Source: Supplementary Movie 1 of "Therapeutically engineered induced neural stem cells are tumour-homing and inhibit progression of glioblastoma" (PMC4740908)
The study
The authors convert mouse embryonic fibroblasts into induced neural stem cells (iNSCs) with Brn2, Sox2 and FoxG1, engineer them with lentiviral reporters or an anticancer protein, and test them as possible drug carriers for glioblastoma (GBM) in culture and in mouse brain.

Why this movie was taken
It is part of the co-culture motion assay. iNSCs carrying a GFP-firefly luciferase fusion (green) and human GBM cells expressing mCherry (magenta; most likely the U87 line) were plated in adjacent chambers of a culture insert, about 500 µm apart; the insert was removed before filming. In the frames, magenta cells are at the left and green cells at the right, over a greyscale transmitted-light image. Single panel. The methods give one image every 10 min for 36 h at ×20; the movie has 192 frames, with no printed clock or scale bar, so its exact time span is unsure.

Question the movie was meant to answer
How do the iNSCs behave over time when cultured across a gap from GBM cells, and do their movements show any preferred direction?

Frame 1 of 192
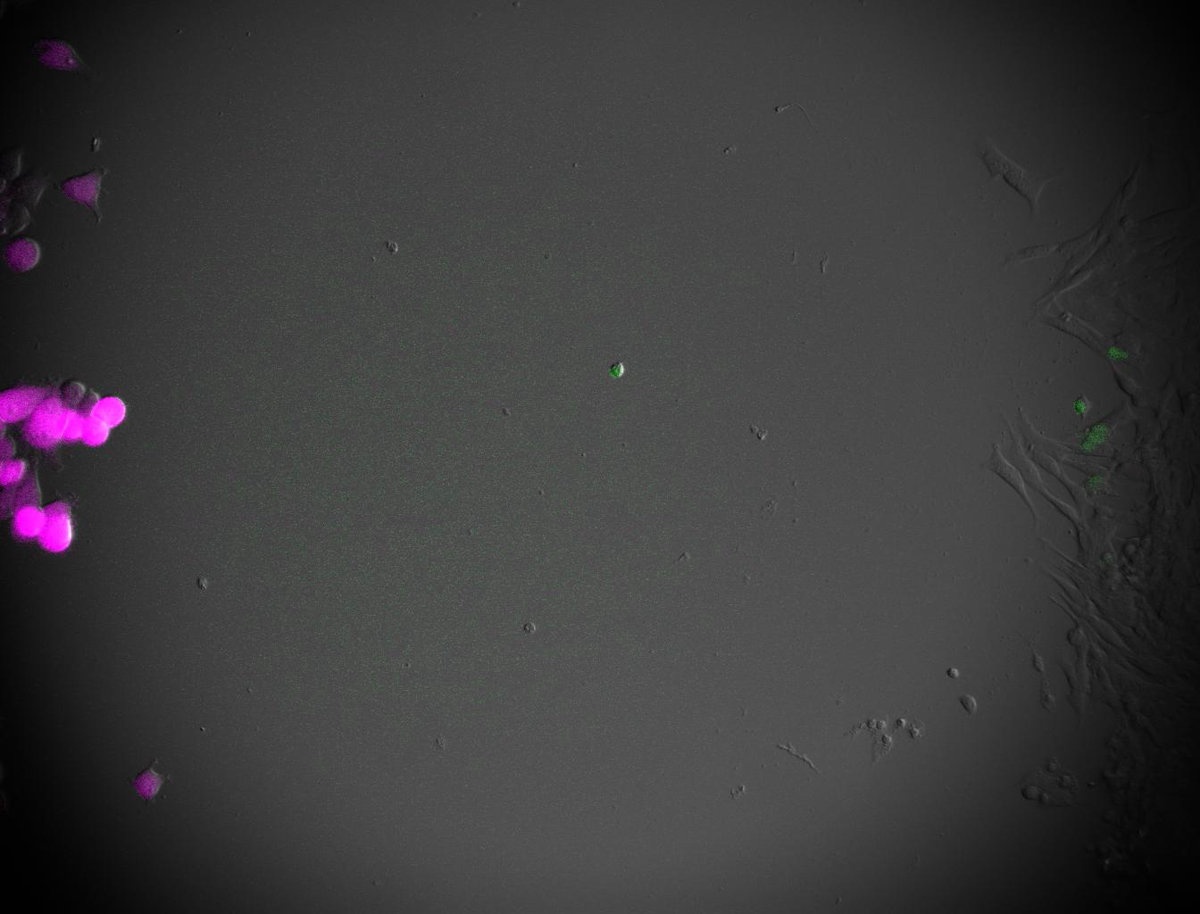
Two cell populations face each other across bare substrate, set up to test whether tumour cells draw neural stem cells toward them. The iNSCs, reprogrammed from mouse fibroblasts, form a dense sheet of spindle-shaped, already adherent cells, some with thin processes reaching into the gap. Only a few show clear GFP; the rest may express the reporter too weakly to register at the dim field edge, or may not carry it, so their identity is less certain. Opposite them, mCherry-expressing GBM cells sit as clumps of bright, rounded cells with a few flatter, angular ones, suggesting that many are loosely spread; rounding also concentrates the cytoplasmic mCherry and makes them look brighter.

Neural stem cells crawl by extending a leading process, gripping the matrix and pulling the cell body after it. In other work, glioma-secreted factors such as CXCL12 and VEGF can bias that crawling. Removing the insert, however, also frees edge cells to move into open space, so advance alone would not prove attraction; direction and persistence must be weighed.

For now the populations are separate. The gap holds only scattered small bodies, including one compact GFP-positive one, probably a stray rounded cell or fragment, and some small cell groups ahead of the iNSC sheet. One frame cannot show motion.

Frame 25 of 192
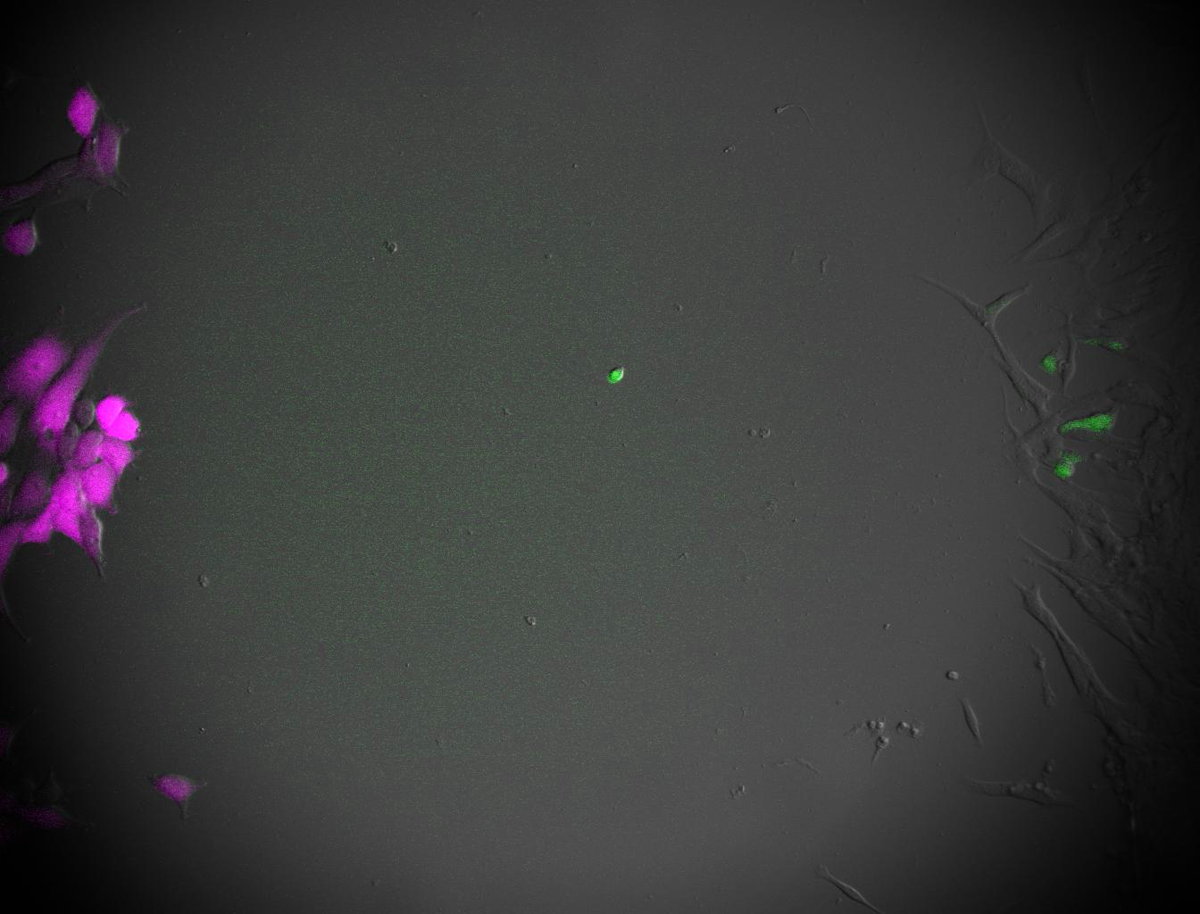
Both populations are remodelling their edges, and neither has crossed the gap. The GBM cells change most. Rounded cells flatten and interlock into a compact colony, and one sends out a long tapering process that grows early and then largely stalls. This supports the earlier reading that they were loosely spread. Integrin adhesion and actin-driven protrusion probably underlie it.

The iNSC edge loosens into individual crawling cells. One extends a long forked process ahead of its neighbours, and the GFP-positive cells shift modestly toward the gap, though their brightness flickers too much to report expression. Advance is not persistent: a GFP-positive edge cell reaches well out, then rounds into a sphere held by fine fibres, and one frame later two touching round bodies take its place before flattening back into the edge. That is probably a division, so proliferation as well as crawling feeds this edge. Below, a rounded cell becomes spindle-shaped.

The stray GFP-positive body stays put, so it is not a migrating scout. Such exploratory movement fits release into free space as well as attraction; no GBM-directed bias is established yet.

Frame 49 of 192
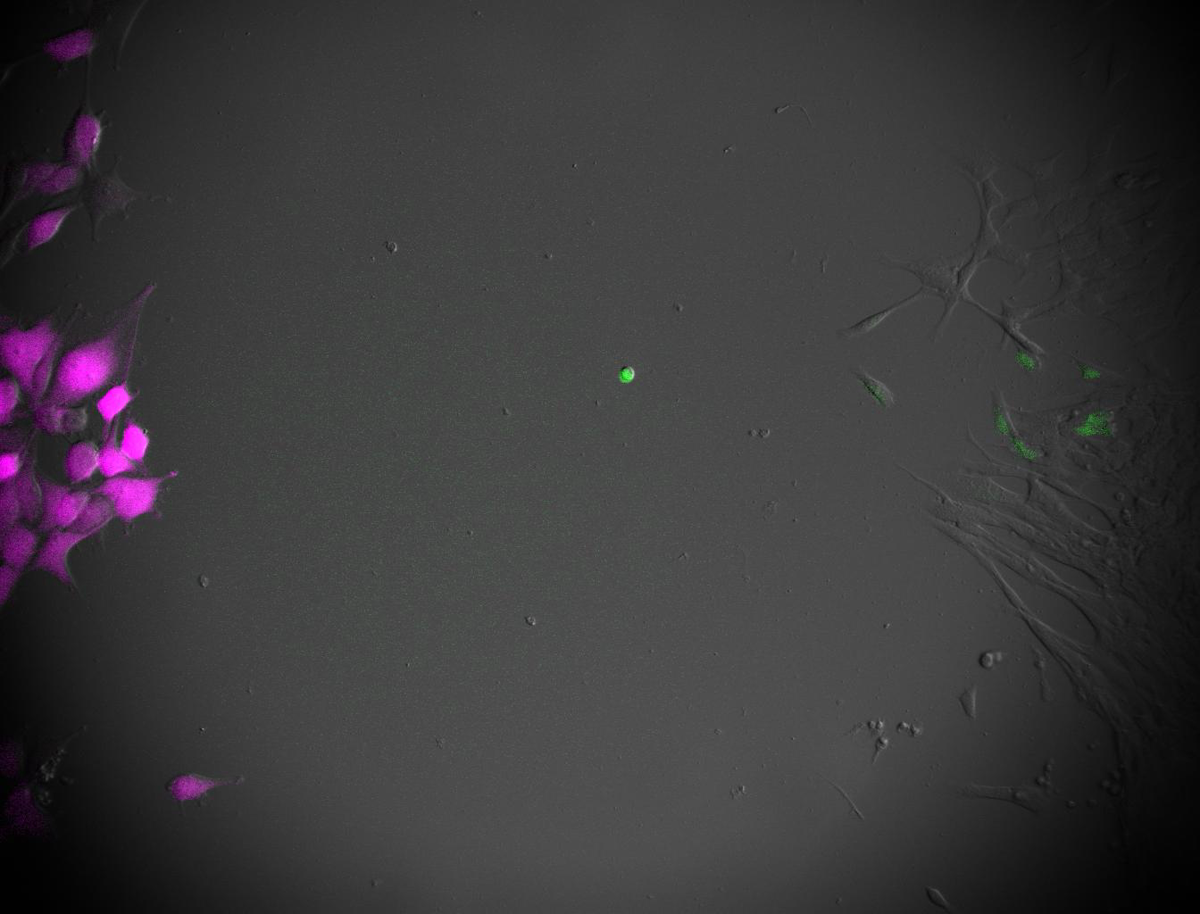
The iNSCs are now moving into the gap faster than the GBM cells, by crawling as individuals and as a loosely aligned group. One faintly GFP-positive cell leaves the edge midway through the interval: it crawls gapward from a neighbour's long process, breaks contact, then turns and travels along the front while switching between compact and spindle shapes. Its gain therefore comes as one burst and not as steady progress. Nearby, unlabelled cells reach forward, then branch in several directions, as if sampling the substrate. Below them, spindle cells line up in parallel with their tips fanning toward the gap, probably through contact guidance and crowding behind them.

The GBM colony mostly loosens. Compact cells separate, one edge cell spreads outward, and a lone cell elongates toward the gap but shifts only slightly. The old long process thins while its tip stays almost fixed, suggesting the cell body broadens behind a persistent adhesion.

The central GFP-positive body barely moves. The iNSCs' forward bias is clearer, but open space alone could produce it, and without a tumour-free edge attraction remains unproven.

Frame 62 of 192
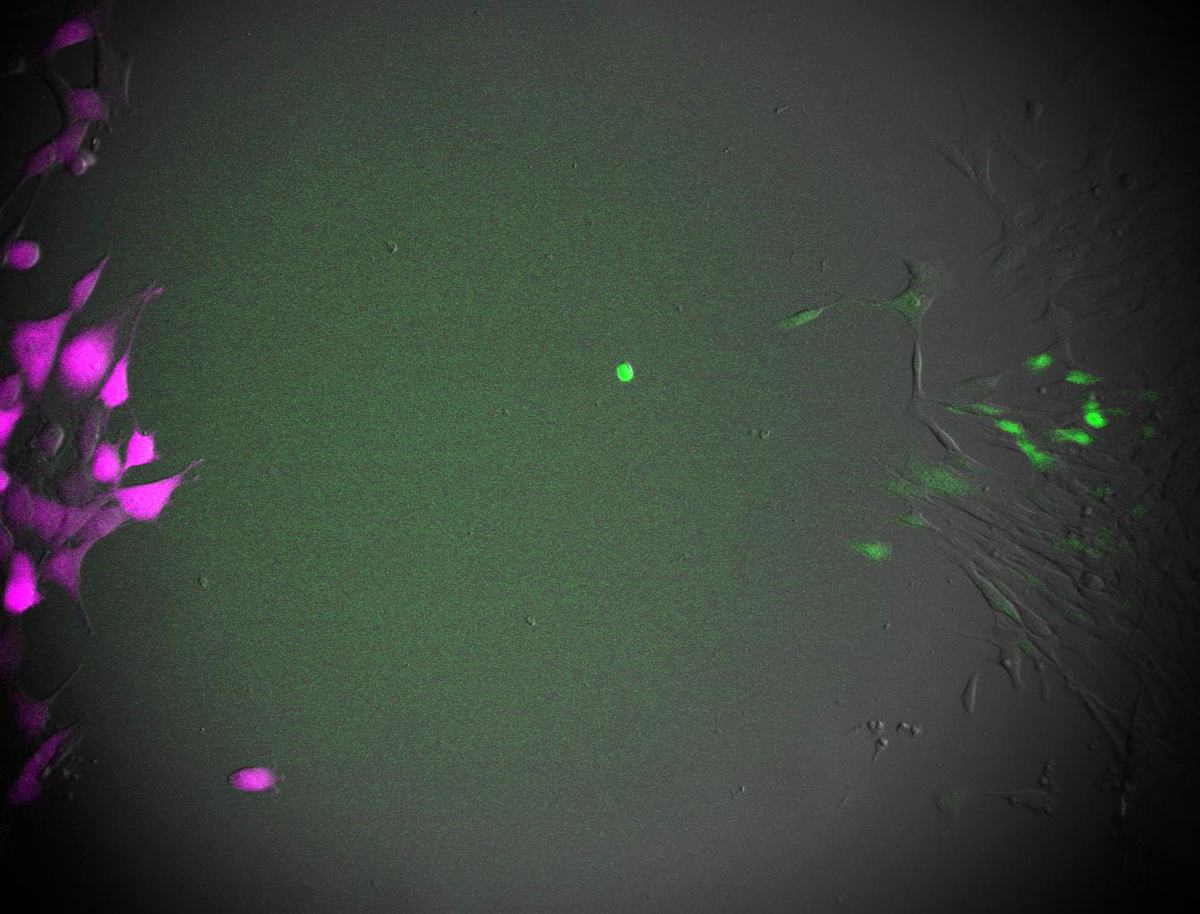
The leading iNSCs explore the gap without heading steadily for the tumour. The faint GFP-positive scout first touches the branched cell's arm, then travels alongside the iNSC edge, rounding up before becoming a spindle again, and gains almost no ground toward the GBM cells. Such turning suggests repeated repolarisation, which argues against a strong steady pull on this cell.

The branched cell shifts gapward and stretches a long process behind it. Ahead, a GFP-positive spindle joined to it by a thin strand now leads; it could be a separate cell or the swollen end of the same process. Stronger GFP detection, with a raised background, does not show induction, but it reveals reporter in cells I had called unlabelled, including the branched one.

The lone GBM cell, which earlier barely shifted, now crawls steadily into the gap and shortens, probably by pulling in its ends. Colony cells extend new processes. In the upper group, a dim mCherry-positive cell pulls in its process, becomes spherical and is replaced by two adjoining round bodies, probably a division. Both populations are therefore entering open space, and the tumour side is also proliferating.

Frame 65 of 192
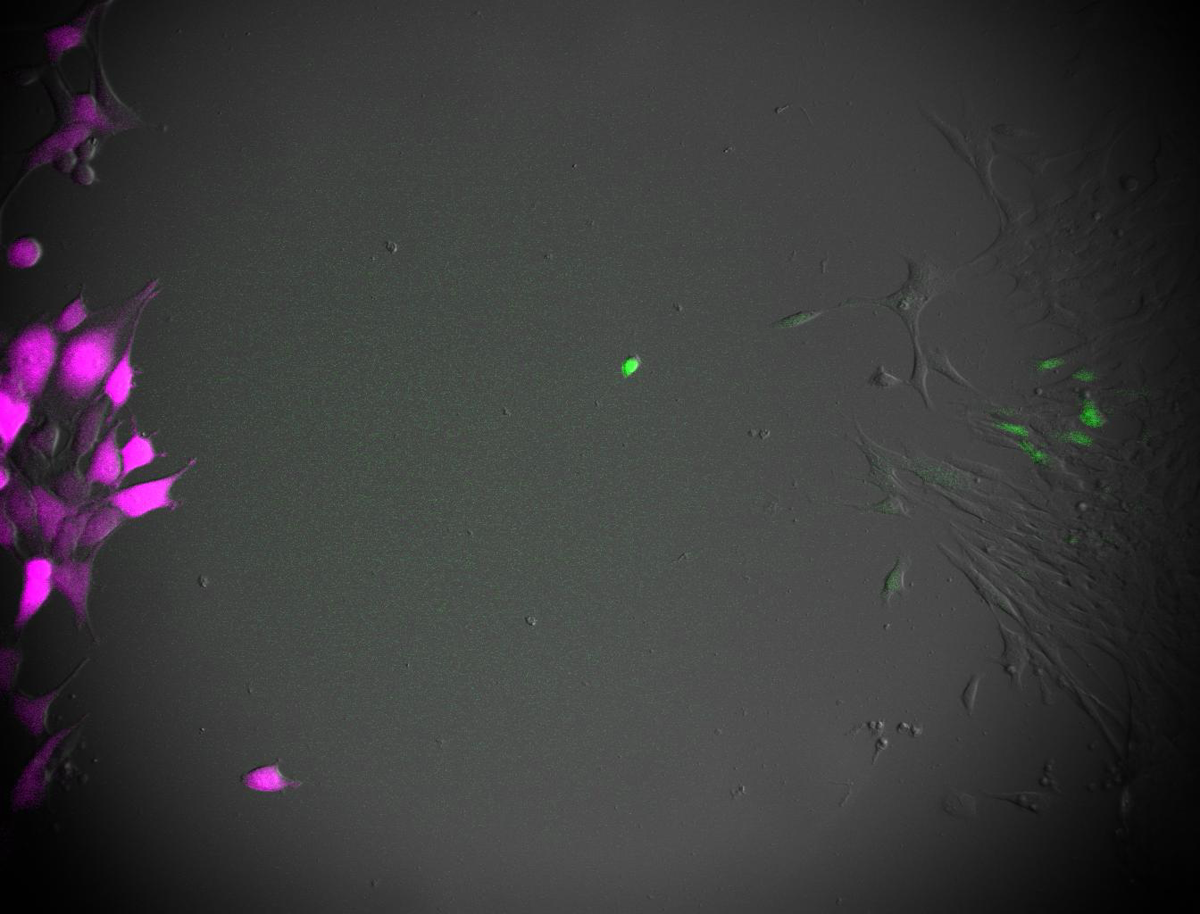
The iNSC edge is advancing by reaching out and letting go rather than by steady travel. The long process that tied the branched cell to the sheet stays attached at first, then frees its far end, leaving two shorter arms. A small compact cell appears beside the tip at about the same time. It may be a separate cell that had lain along that process, pulled loose as adhesions gave way under actomyosin tension. Just below, edge cells push a fan of processes into the gap.

The scout drifts along the edge, then turns and shifts slightly back toward the iNSCs, further weakening any case for its steady attraction. The stray GFP-positive body changes from round to teardrop-shaped, making a live cell more likely than a fragment. Overall GFP dimming follows a drop in background, so it does not show reporter loss.

Among GBM cells, an upper edge cell abruptly retracts its process, while a lower one rounds and respreads without visible division. The lone cell continues gapward with a new pointed process.

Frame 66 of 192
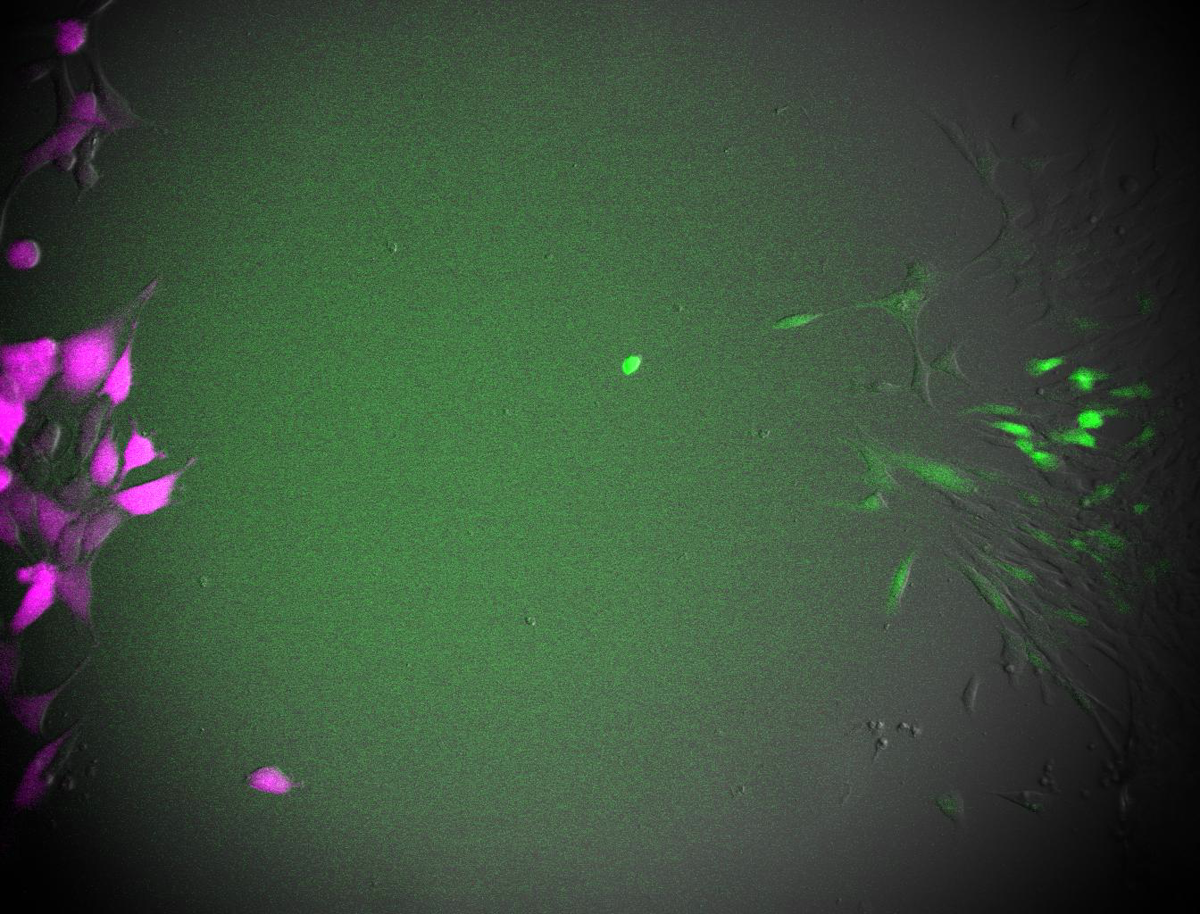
The iNSC population gains little ground in this single step, but more of it proves to carry the reporter. GFP-luciferase now registers in the branched cell, the leading spindle, the scout and many cells deeper in the sheet. Because the cell-free gap brightens at the same moment, this is a detection change and not new expression; it strengthens the earlier suspicion that many "unlabelled" cells were simply dim iNSCs.

Individual cells still remodel. The compact cell on the gapward side of the branched cell flattens and puts out thin processes, which supports its being a separate, living cell that is re-adhering. A second small cell, on the sheet side, broadens against the same arm. The scout narrows from a wedge into a spindle lying mostly along the iNSC edge, so it has not turned toward the tumour. The stray GFP-positive body stays in place.

Across the gap, an upper GBM cell rounds up, either by releasing adhesions or in preparation for division, while the lone GBM cell shifts slightly gapward. Lower in the colony, a bright spindle-shaped cell erupts in small blebs at one end, possibly the onset of death, although blebbing can be transient. Nothing here adds evidence of attraction.

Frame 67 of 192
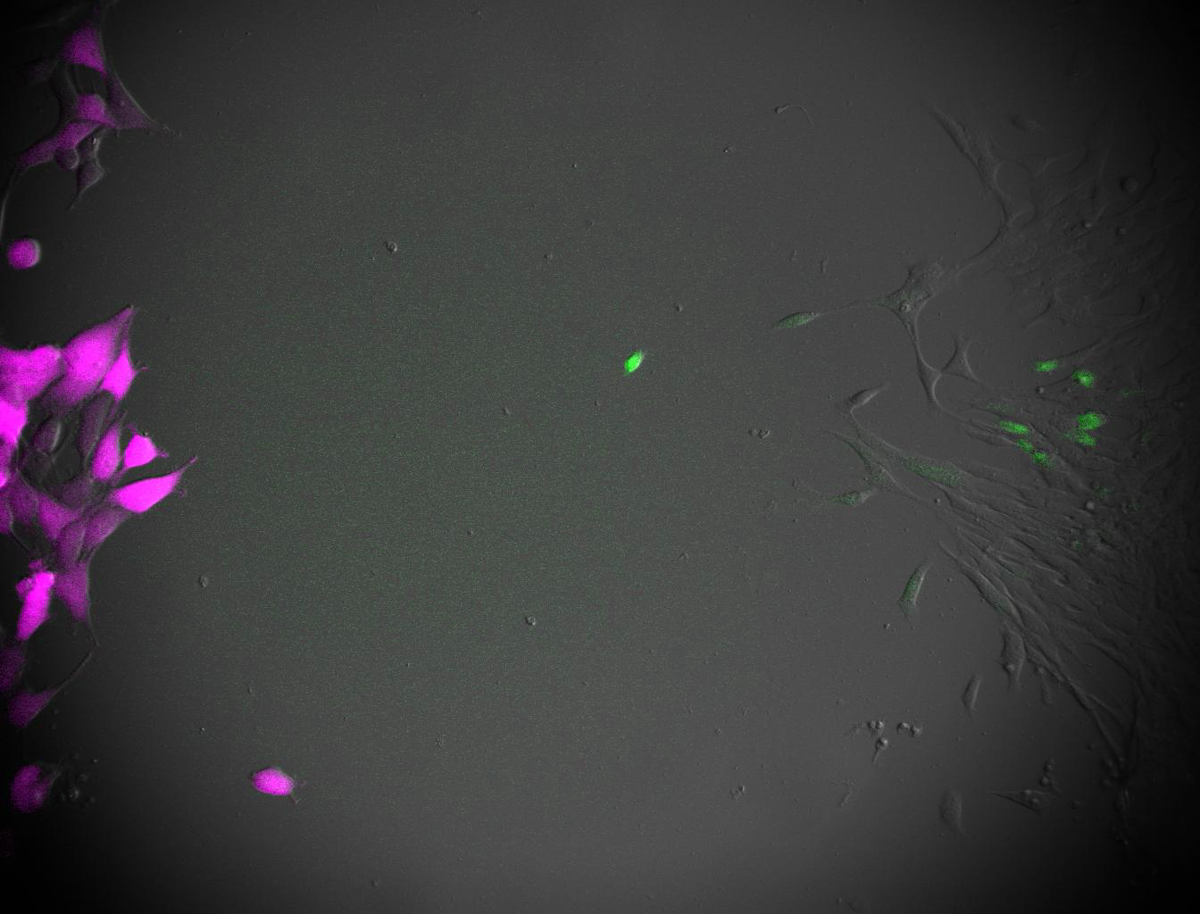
Cells on both sides are changing their grip on the substrate, with little net travel. The upper GBM cell that had rounded appears flat and angular again, with no daughter pair visible, which favours transient adhesion release over the division I had left open. A neighbour now sends a finer process toward the gap, while the main colony's long process pulls back at last, so its adhesion was not permanent. The lower spindle-shaped GBM cell keeps blebbing and sheds a small piece beside it, which makes death likelier than a passing bleb. The lone cell barely moves.

Among the iNSCs, the two small cells beside the branched cell part ways. The one on the gapward side becomes a spindle and touches an arm of the fan of edge cells below, so it did re-adhere; the one on the sheet side spreads into a clear three-armed shape against the branched cell. The leading spindle holds its place, and the scout edges back toward its own sheet, again without heading for the tumour. The stray GFP-positive cell lengthens and its ends fray, probably as it begins to spread, but it gains no ground.

GFP fades together with the empty background, so the reporter has not been lost. Local remodelling, not attraction, explains this step.

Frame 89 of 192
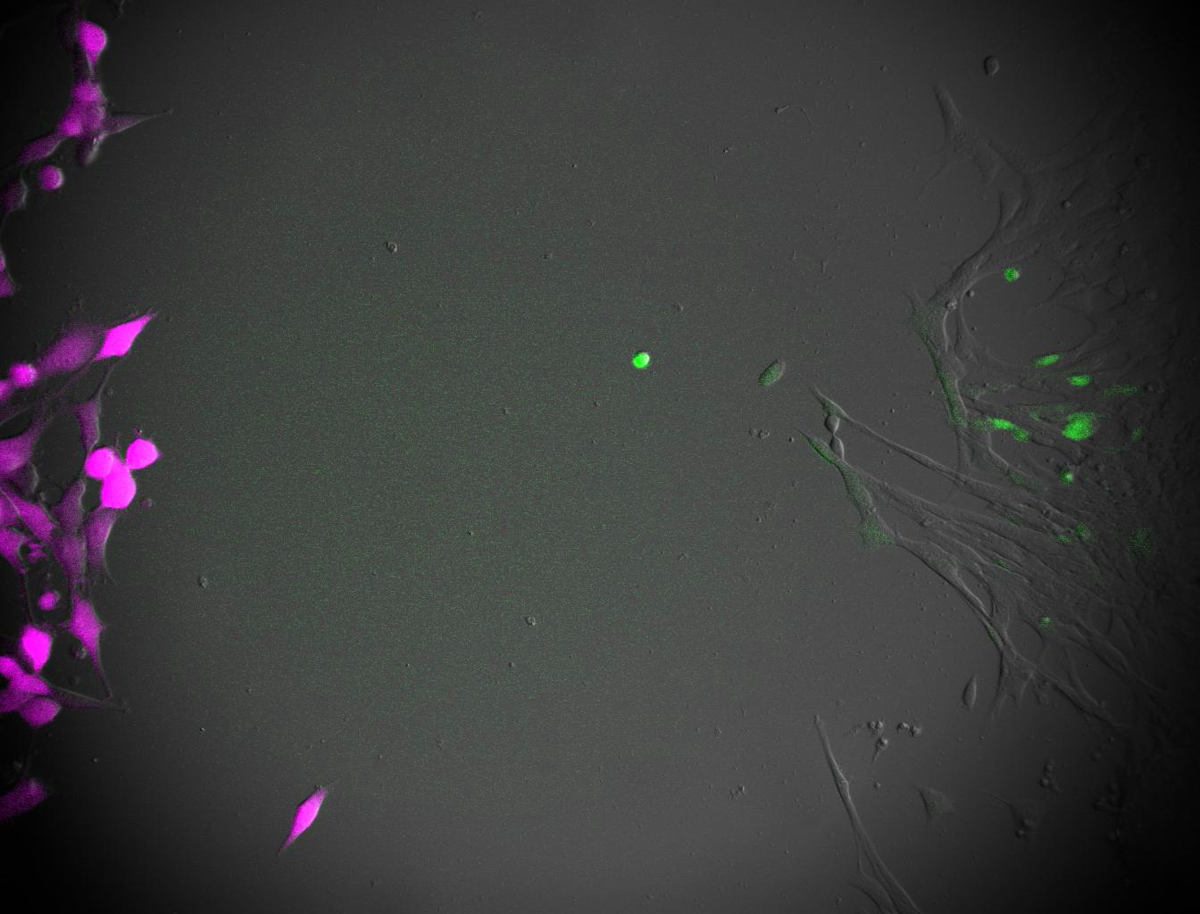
The iNSC front is now advancing as a connected group, while cells that led alone gain little. Spindle cells push a shared tip slightly gapward, and the edge below it becomes a smooth, bowed border, as expected if linked cells pull on one another. Behind the tip, a bridging arm swells at the end into a compact body and then two small beads, either a slender cell dividing or a stretched arm beading. The leading spindle breaks free early, so it was a separate cell, then drifts mainly along the front. The scout makes a brief gapward excursion, turns back and apparently joins the edge, while the branched cell folds back against the sheet. New elongated cells enter farther along, pointing only obliquely at the tumour.

The stray GFP-positive cell rounds up again, so its apparent spreading failed.

The GBM colony turns over. The large cell whose long process had pulled back becomes a sphere and is replaced within a few frames by two smaller bodies that respread, probably a division. The blebbing lower cell breaks into mCherry-positive fragments, as in apoptosis. Another cell retracts its process, and three existing neighbours round into a cluster. The lone cell crawls gapward, then slows and turns. These changes favour exploration plus crowd-driven spreading over strong attraction.

